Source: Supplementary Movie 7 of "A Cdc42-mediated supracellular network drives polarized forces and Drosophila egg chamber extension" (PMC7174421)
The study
The authors use live imaging, genetics, optogenetics and laser cutting on dissected fly egg chambers to ask what the small GTPase Cdc42 does in the follicle cells, the single-layered epithelium around the germline. One tool is PA-Cdc42DN, a dominant-negative Cdc42 fused to the light-responsive LOV2 domain, designed to become active in blue light.

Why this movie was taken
It is one of the optogenetic tests at late stage 9 to stage 10A. The follicle cell expresses PA-Cdc42DN C450M, a version whose mutation keeps LOV2 in its dark state, used as the light-insensitive control. Grey signal is UtrABD-GFP, which labels F-actin, imaged by confocal about 1 µm inside the basal surface. The photoactivated region covers the whole field; the protocol alternates 458 nm light with imaging. Single panel; the printed clock runs from 00'00" to 29'30" over 60 frames, about 30 s apart. Scale bar 5 µm.

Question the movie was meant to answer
Does the amount or distribution of basal F-actin in this control cell change during blue-light exposure, and if so, where and when?

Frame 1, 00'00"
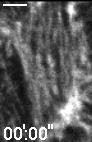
The basal cortex of this follicle cell is packed with roughly parallel F-actin bundles. In this epithelium such bundles are known to anchor through integrins to the basement membrane, lie mostly across the egg chamber's long axis, and act with myosin II as a contractile corset that helps the egg elongate. Around stages 9 to 10, the basal actomyosin in these cells is known to wax and wane over several minutes, driven by Rho1 and Rho kinase, so some fluctuation is expected without any perturbation. Cdc42, when GTP-bound, typically promotes actin assembly through effectors such as WASP-Arp2/3, often in protrusions and at the cortex. Active PA-Cdc42DN should interfere with that signalling; the C450M version should stay caged, so this cell tests whether blue light, imaging or expression of the construct alone alters basal F-actin.

At the start, UtrABD-GFP reports moderate, uneven F-actin along the bundles, with short denser segments mid-cell. The strongest accumulation lies at one end of the fibre array, probably where bundles end near a border with neighbouring cells; a smaller one sits near the opposite end. An actin-poor strip flanks the array, perhaps a gap between bundles or near a cell boundary. One frame cannot show whether these levels are stable or caught mid-oscillation.

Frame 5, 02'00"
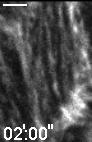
The bundle array holds its position and orientation while the actin around it is rearranged within tens of seconds. The dense patch at the end of the array, one mass at first, swells slightly and resolves into two lobes by about 01'00"–01'30", then turns dimmer and more filamentous by 02'00". Rapid assembly and disassembly in a branched or cortical network at the cell border could do this, as could actomyosin pulling on it; UtrABD-GFP cannot separate new polymer from gathered filaments.

Mid-cell, F-actin signal falls steadily from the first frame, by about a third in two minutes and to a similar degree along the whole array, leaving thinner, better separated fibres. The bundle along the flank nearest the patch meanwhile gains dense segments, and the actin-poor strip does not darken to match, so this is a loss from the mid-cell network rather than a general dimming. It could be the waning part of a normal basal oscillation already under way when the movie starts, although bleaching or a slight focus shift could contribute. With Cdc42DN expected to stay caged, two minutes gives no reason to invoke Cdc42 inhibition.

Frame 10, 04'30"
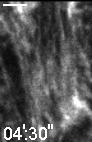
The basal network starts to regain F-actin across mid-cell, so the earlier dimming was reversible. Fibres stay sparse and separate until about 03'30". By 04'00" to 04'30", UtrABD-GFP signal rises among them in the half nearer the dense patch, filling the gaps and making single bundles harder to resolve. The neighbouring actin-poor strip stays dark, which argues against a general brightness change, and the recovery makes bleaching a poor explanation for the earlier loss. A small focus shift could still blur the fibres. This is probably the start of a rising phase of the basal actomyosin oscillation. In other follicle cells Rho kinase and myosin pulse mid-cell while Rho1 at the junctions stays steady [PMC5865161], and F-actin pulses with myosin, often slightly ahead of it [PMC4759631]; none of these regulators is imaged here.

Actin is also redistributed at the edges. The two-lobed patch condenses into one compact focus by 02'30" to 03'30", then stretches along the probable cell border. The flank bundle loses its dense segments, while actin accumulates at the array's opposite end. Nothing yet resembles a sustained light-induced loss.

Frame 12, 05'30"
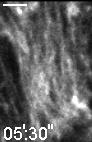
The basal network keeps gaining F-actin, and the rise now spreads along the array instead of staying in the half nearer the dense patch. By 05'00" the fibres toward the opposite end are also stronger. By 05'30" a cluster of short, dense segments has formed mid-cell, beside the still-dark slit between bundles. Single fibres are easier to see again while the signal is higher, so a focus blur alone does not explain the rise seen at 04'30". The actin-poor strip stays dark, with a sharper actin-rich margin.

This fits the rising phase of a basal oscillation. Because total mid-cell signal has more than doubled since 03'30", gathering of filaments already in this plane is not enough: the cell is probably assembling F-actin on the bundles or bringing it in from elsewhere. In other follicle cells F-actin rises with myosin or about 40 s before it [PMC4759631], so myosin pulling is not a necessary first step.

At the probable cell border, the secondary focus elongates and then disperses into a looser mesh, while the main focus persists, so border actin turns over within about a minute. Basal F-actin is increasing under blue light, as an uninhibited cell could do.

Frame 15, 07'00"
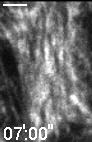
The basal network reaches the top of its rise, with mid-cell F-actin nearly three times its 03'30" level by 06'30" and no further gain at 07'00". F-actin now concentrates into discrete dense stretches of individual bundles. At 06'00" the mid-cell cluster extends along the fibres toward the end opposite the dense patch. By 06'30" one bundle there carries a strong, continuous segment several micrometres long, and by 07'00" shorter dense segments have appeared on its neighbours, roughly level with it. The flanking strip stays actin-poor. The half where recovery began remains as rich in actin as the far half, so the rise has filled the array rather than moved through it. By 07'00" the side beside the strip has begun to lose actin while the side nearer the patch still gains.

Near-simultaneous strengthening of neighbouring bundles suggests a shared signal across the cell. Rho kinase is known to spread inward from the junctions while Rho1 there stays constant [PMC5865161], which could do this, though added polymer without it is possible.

The border patch narrows and stretches along the probable cell edge, losing its side arm, perhaps under tension from the bundles. There is no sign of Cdc42-inhibition-like loss.

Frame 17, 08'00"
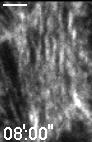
The mid-cell network passes its peak and starts to lose F-actin, so the gain of the last few minutes was a pulse. The strong continuous segment weakens and breaks up by 07'30", and by 08'00" thinner, separate fibres remain in its place. The loss is deepest beside the actin-poor strip and trails by about a minute on the side nearer the border patch. This fits Rho kinase-myosin activity subsiding, with gathered filaments loosening or disassembling, roughly four minutes after the rise began; in other cells myosin phosphatase recruited by the myosin itself shuts the pulse off [PMC5865161].

The loss is not cell-wide: the flank bundle gains dense stretches toward the opposite end, and a focus near the array's end beside the actin-poor strip sharpens and lengthens. A uniform effect of light, bleaching or focus would not readily raise these while mid-cell falls.

The border patch stays dense and elongates, while a looser arm rejoins it in a Y, possibly a cell vertex. A reversible, local cycle remains likelier than Cdc42 inhibition; another rise would strengthen that reading.

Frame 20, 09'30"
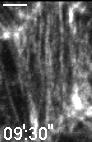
The mid-cell network moves further into its waning phase. Short dense segments fade between 08'00" and 09'00", and by 09'30" thin, long bundles remain, separated by actin-poor gaps. Because these bundles persist, the cell appears to shed F-actin from a lasting scaffold, probably as Rho kinase-myosin activity subsides. Mid-cell F-actin is still about half as high again as at 03'30" and is still falling, so this is not yet a trough from which a period could be read; basal oscillations in this epithelium are reported to take about six to eight minutes [PMC4759631].

F-actin meanwhile builds up at the periphery. The border patch contracts from a streak into a broader, denser mass, with a fine mesh beside it, and two compact foci sharpen where the actin-poor strip ends, probably at a cell vertex. The flank bundle's dense stretch near the opposite end also strengthens. These gains argue against bleaching or a light-induced, cell-wide loss. Redistribution from mid-cell is possible, but separate local assembly or border contraction would look the same.

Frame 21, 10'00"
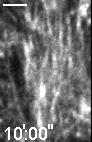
The basal bundles are suddenly rich in F-actin, but the rise itself was not recorded. Between 09'30" and 10'00" mid-cell signal jumps by half or more, the whole tissue is displaced by roughly 2 µm, and the fine actin pattern differs as much as it does over four minutes or more of continuous movie. The image frame itself changes too, so this is probably a new imaging run with a repositioned, refocused egg chamber, and the real interval may be longer than the clock says. The cell could have completed its decline and begun a second pulse in between, or a change of depth could have raised the signal.

Within this new view, dense actin sits beside the bundle that borders the actin-poor strip, a neighbouring fibre is beaded and kinked, and haze fills the gaps between fibres as in the earlier rise, while the strip stays dark. An actin streak runs along the strip's margin and the border patch is a loose mesh, but how they came from the earlier foci cannot be followed.

The bundle scaffold persists and basal F-actin is high, so there is still no loss under blue light; the timing of this second high phase is unknown.

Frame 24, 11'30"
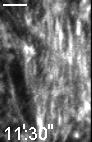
The mid-cell network is at the top of its second high phase and starts to turn over. F-actin is highest at about 10'30", when a diffuse, dense cluster links neighbouring bundles mid-cell, and total mid-cell signal has eased by about 8% at 11'30". The loss is uneven: the side beside the actin-poor strip sheds nearly a fifth of its signal between 10'00" and 11'30", while the side nearer the border patch holds its gain. There the actin lies in strong, straight segments several micrometres long on adjacent bundles. Myosin drawing loose filaments into those bundles as the rest disassembles would look like this, though local polymerisation remains possible. The earlier pulse also faded first beside the strip.

The dense spot and kinked fibre of 10'00" weaken within about a minute, so they were transient. At the probable vertex, the streak along the strip's margin shortens into a compact focus by 11'00", then sprouts short branches, while the margin behind it loses actin. This control cell again shows local redistribution, with high basal F-actin and no sustained loss under blue light.

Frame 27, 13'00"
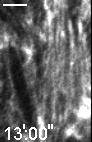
The bundles continue to lose the F-actin of the second high phase, by about a fifth between 11'30" and 13'00", but the array does not empty. The strong segments of 11'30" shorten and break up by 12'00", leaving mainly short remnants by 12'30", while a short rod near the flank persists. By 13'00" moderate UtrABD-GFP signal lies along many fine, parallel fibres. This is a waning phase that began soon after 10'30": as Rho kinase-myosin activity subsides, gathered filaments probably loosen or disassemble around a lasting scaffold. Because the rise before it was not recorded, its peak cannot be used to time the rhythm.

F-actin rises strongly at the ends. The border patch swells into a broad, very dense mass by 12'30" to 13'00", and a nearby compact focus becomes branched, suggesting local assembly or contraction at the cell edge. Bundle ends opposite the patch also strengthen, while the vertex focus shrinks. Redistribution from mid-cell could contribute, but these gains argue against general light-induced F-actin loss.

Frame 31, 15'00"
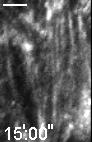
The mid-cell array continues in its waning phase and sheds F-actin gradually, another fifth between 13'00" and 15'00". The fine fibres keep moderate UtrABD-GFP signal through 13'30", then thin out, leaving a few separate bundles and actin-poor gaps by 15'00". One long bundle in the half nearer the border patch stays distinct from 13'30" on, so the scaffold again outlasts the actin gathered on it. The decline is slowing but has not stopped, and this fall has lasted more than four minutes, longer than the earlier one was watched, consistent with Rho kinase-myosin activity that cycles without a fixed rhythm.

The border patch stays dense until about 14'00", then loosens into a mesh spread along the cell edge, while its branched neighbour breaks up, leaving a rod. Because patch and bundles now fall together, actin shed mid-cell is not simply being stored there. The vertex focus spreads into a streak, then condenses into a compact spot by 15'00", perhaps through local contraction or assembly. The strip's blurrier margins hint at a small focus change, but this local gain argues against general light-induced loss.

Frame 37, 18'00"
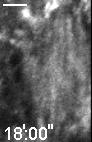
The basal array reaches its low point at about 16'30", then begins another rise. Sparse bundles, including the long one near the border patch, persist through the low phase. From 17'00" diffuse F-actin builds between mid-cell fibres, and by 18'00" it fills most gaps, with mid-cell signal up by nearly half in 90 seconds, as at the start of the 04'00" rise. Renewed Rho kinase-myosin activity could follow the same cycle. The fibres and the strip's edges blur steadily here, so the focus is drifting; but the blurring began before 16'30", while F-actin was still low, so lost focus by itself did not raise the signal.

The cell edges remodel faster. The border patch condenses, extends a dense arm along the cell edge by 16'00", then fades from 17'00", partly perhaps through that blur. At the opposite end, separate accumulations join into a curved actin cable by 17'00", probably along a cell border, before one end thickens into a dense focus. The vertex spot disperses. These opposite changes still give no sign of sustained, light-induced F-actin loss.

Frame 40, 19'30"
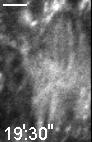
The mid-cell network completes most of its rise by 18'30" and levels off by 19'30", with F-actin signal over 80% above its 16'30" low and spread across neighbouring bundles. Unlike the strong linear segments of earlier peaks, this gain is a dense, mesh-like zone that hides single fibres, with an oblique band crossing the bundle direction at 19'30". The fibres are at their blurriest of the movie so far and the actin-poor strip also brightens, so out-of-focus light adds haze; the last small gains could be only that. The strip gains less than half as much as mid-cell, however, so most of the rise is probably F-actin, whether on unresolved bundles or in new cortical mesh.

At the opposite end, the dense focus of the curved cable becomes two-lobed by 18'30", then loses much of its actin by 19'30", while a streak on the cable's other side loosens into several strands. After nearly 20 minutes of blue light, basal F-actin can still rise strongly, as expected if Cdc42DN stays caged.

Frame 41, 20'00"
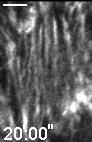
The basal array reads again as a set of long, separate F-actin bundles, with denser stretches near their ends and only moderate signal mid-cell. The mesh-like zone and oblique band are gone and fine fibres are sharp, but the image frame changes here as it did at 10'00", the tissue is displaced sideways by roughly 3 µm, and the pattern has changed as much as over several minutes of continuous movie. This is probably another new imaging run refocused on the basal plane, so how much F-actin the cell lost, and how long that took, was not recorded. The rise before it stands, because it built up step by step over three minutes while the view was continuous; only its mesh-like look is likely to owe much to the drifted focus.

In the new view, very dense actin masses lie at the array's end nearer the border patch, perhaps built by cell-edge assembly or contraction, although restored focus exaggerates them. The persistent bundle scaffold gives no sign of Cdc42-inhibition-like loss; levels just before and after this jump should not be compared directly.

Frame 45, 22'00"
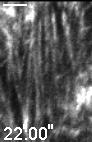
The bundle array now stays in place, so levels can be compared again, and mid-cell F-actin declines by about a fifth, most strongly toward the border patch. Fine fibres still carry moderate UtrABD-GFP signal at 21'00", but by 22'00" the gaps between them are darker while several long bundles persist, their dense end segments weakening only slightly. This fits the tail of a waning phase, with Rho kinase-myosin activity probably subsiding around a lasting scaffold, though the break at 20'00" hides when it began.

Actin at the edges remodels more strongly. The two masses near the border patch lose their trailing arm and draw into one larger, dense accumulation, while a mesh assembles just beyond, probably in a neighbouring cell's cortex. At the opposite end, a hooked actin structure closes into a loop by 21'30", then condenses into a compact block, perhaps through actomyosin contraction or new polymerisation. A spot on one bundle grows a short oblique spur, suggesting filaments linking bundles or branching locally. These gains again argue against general light-induced F-actin loss.

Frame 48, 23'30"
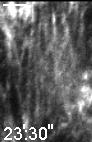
The mid-cell network turns from its decline at 22'00" toward a gain, with diffuse F-actin building between bundles on the side nearer the border patch at 23'00" and filling more gaps by 23'30". The actin-poor slits on the other side stay dark and one bundle's end segment remains sharp, so the rise looks local, although finer fibres soften and a small depth change could contribute. Earlier rises began this way, so Rho kinase-myosin activity may be recovering; dense linear segments forming next would support that.

The large accumulation near the border patch spreads and sheds satellite foci by 22'30", opens around an actin-poor centre by 23'00", then shrinks into separate clumps. Filaments released there could feed the neighbouring mesh, but separate disassembly and assembly would look the same. At the opposite end, the compact block and its neighbour enlarge into broad, dense masses. The oblique spur briefly forms a fork joining adjacent strands, then blurs. F-actin is still being redistributed, with no cell-wide loss under blue light.

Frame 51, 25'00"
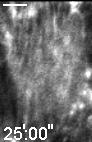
The mid-cell network gains diffuse F-actin strongly, by nearly half in 90 seconds, but the dense linear segments I was waiting for have not formed. The rise spreads in order: UtrABD-GFP signal strengthens on the side nearer the border patch at 24'00", crosses the array by 24'30", and by 25'00" fills most of the slits that were dark at 23'30", reaching the far side about a minute after the near side. The flanking actin-poor zone stays dark, so stray out-of-focus light is not the main source of the gain, although most fibres lose definition and the focus is probably drifting. In other follicle cells each pulse of Rho kinase starts at the junctions and spreads inward, ahead of myosin, while junctional Rho1 stays steady [PMC5865161]; a wave of that kind could carry this rise, and new cortical mesh is an alternative.

Near the border patch, the actin clumps link into an oblique chain by 24'00", then break into compact foci by 25'00". At the opposite end, the broad masses shrink while a neighbouring focus becomes star-shaped, probably at a vertex where several cell borders meet. Basal F-actin still shows no sustained loss under blue light.

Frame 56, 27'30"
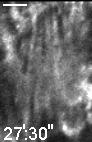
The mid-cell network completes a full pulse: F-actin peaks at about 25'30", at some 1.8 times its 22'00" level, then wanes. The haze of 25'30" resolves by 26'00" to 26'30" into denser lengthwise stretches on the side nearer the border patch. One remains strong at 27'00" and thins by 27'30" as dark slits reopen. So the linear segments missing at 25'00" came late, after total signal had passed its top. Actin filling the network first and being drawn into bundles afterwards by Rho kinase-myosin would give this order. The side beside the strip again loses actin first. Blurring, especially at the flank, shows that the focus is still off and probably hides finer segments.

Edge actin remodels more strongly. Near the border patch, the compact foci merge and disperse by 26'00" while a broad mass builds beside them. Beyond the array's end, a new focus grows from 25'30", elongates by 27'00" and becomes a curved band by 27'30", perhaps a neighbour's cortex or a small protrusion built by local assembly. The star-shaped focus at the opposite end loosens into strands. Bundles persist, with no sustained light-induced loss.

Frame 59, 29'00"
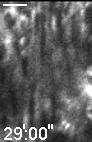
The mid-cell network goes deeper into the waning phase that followed the 25'30" peak, losing another quarter of its F-actin signal over a minute and a half while its bundles persist. UtrABD-GFP signal between fibres falls stepwise, and by 29'00" dark slits separate faint, long bundles. One bundle keeps a short, dense segment at the end away from the border patch, and focus changes little meanwhile, which argues against simple blurring. Subsiding Rho kinase-myosin activity around a lasting scaffold remains the likeliest cause.

Edge actin again follows its own timing. The curved band beyond the array shrinks to one focus by 28'00" and then to small remnants, so it was a short-lived assembly. The neighbouring broad mass stays very dense and becomes more compact. At the opposite end, strands join into an arc by 28'00" and break into foci by 28'30", while a new spot condenses by 29'00", probably through local polymerisation or contraction. This low phase resembles earlier reversible ones, though too little movie remains to show recovery.

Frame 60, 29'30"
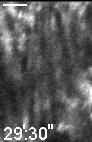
The mid-cell network is still losing F-actin slowly when the movie ends: faint, long bundles persist between actin-poor slits, and the last dense segment, at the end away from the border patch, weakens. Mid-cell signal has come down to about its 22'00" level, the previous low point in this stretch, and no lower. Rho kinase-myosin activity is probably still subsiding, with no recovery visible yet.

Actin at the cell edges keeps rearranging. At that same end, the new spot stretches into a longer, dimmer strand parallel to the bundles, while nearby foci join into a broad accumulation, through local assembly or actomyosin gathering. The dense mass near the border patch loosens into a wider mesh.

Over the whole exposure, basal F-actin rose and fell without sustained loss, as expected if Cdc42DN stays caged. Changes in position and depth at 10'00" and 20'00" prevent a strict comparison of start and end levels, and one cell without Rho kinase or myosin reporters cannot establish the cause.

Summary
Parallel basal F-actin bundles form a lasting scaffold in this follicle cell; in this epithelium they are known to work with myosin II as a contractile corset. Over the movie, the cell repeatedly loaded and unloaded actin on this scaffold. Mid-cell F-actin fell to 03'30", rose nearly threefold by 06'30"–07'00", and was still falling at 09'30". It was high again at 10'00"–10'30", then waned to a low at 16'30". A further rise ran from 17'00" to 19'30", and another from 22'00" to a peak at 25'30", falling to the end. The view jumps at 10'00" and 20'00", probably because separate imaging runs were joined, so the second rise and third fall were not recorded and the rhythm cannot be timed across the jumps. Where it can be followed, a pulse takes several minutes, as reported for F-actin and myosin in other follicle cells [PMC4759631]. Cycling Rho kinase-myosin activity probably drives this, but neither was imaged. Actin accumulations near cell borders assembled, split and dispersed within minutes, often out of step with mid-cell. Some probably belong to neighbouring cells.

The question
Yes, basal F-actin changes in amount and distribution, but as large, reversible pulses without progressive loss. Mid-cell bundles gain and lose actin (compare 03'30", 06'30", 10'30", 16'30", 19'30", 22'00" and 25'30"), and the last peak is only about a tenth below the first, although focus differs. Dense accumulations relocate near cell borders (08'00", 13'00", 22'00"). The dim last frame matches the 22'00" low and is no deeper than the 03'30" low, so it is weak evidence for a late decline, but recovery is not shown. In the paper's matching movie of the light-sensitive PA-Cdc42DN, mid-cell F-actin instead falls almost continuously, by about 80% in 29 minutes, without a comparable rebound; surrounding areas there also dim, so bleaching may contribute. Showing that light has no effect here would still need pre-light frames and more cells.

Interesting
First, border actin remodels on its own schedule: it builds at 13'00" as mid-cell wanes, but both fall by 15'00". Separate regulation, perhaps of protrusions or junctions, is possible. Confidence is moderate. Mosaic F-actin labelling with a membrane marker would identify the owning cell; Rac and Cdc42 activity sensors could test regulation.

Second, pulses move through the cell. The rise at 04'00"–05'30" starts in the half near the border patch and the rise at 23'00"–25'00" crosses from that side to the actin-poor strip, each in about a minute, while the decline at 07'00"–08'30" begins beside the strip. Rho kinase flowing inward from junctions where Rho1 stays steady [PMC5865161] could do this. Confidence is moderate for the order and low for the cause. Imaging Rho kinase, myosin and F-actin together in fast z-stacks, with Rho kinase inhibition, would test it.

Third, an oblique spur appears on a bundle by 22'00" and briefly forks toward adjacent strands before 23'30". It might be a crosslink that shares load, or branched actin. Confidence is low, as it is a single event. Higher-resolution imaging with Arp2/3 and crosslinker markers, followed by laser cutting, could distinguish these.

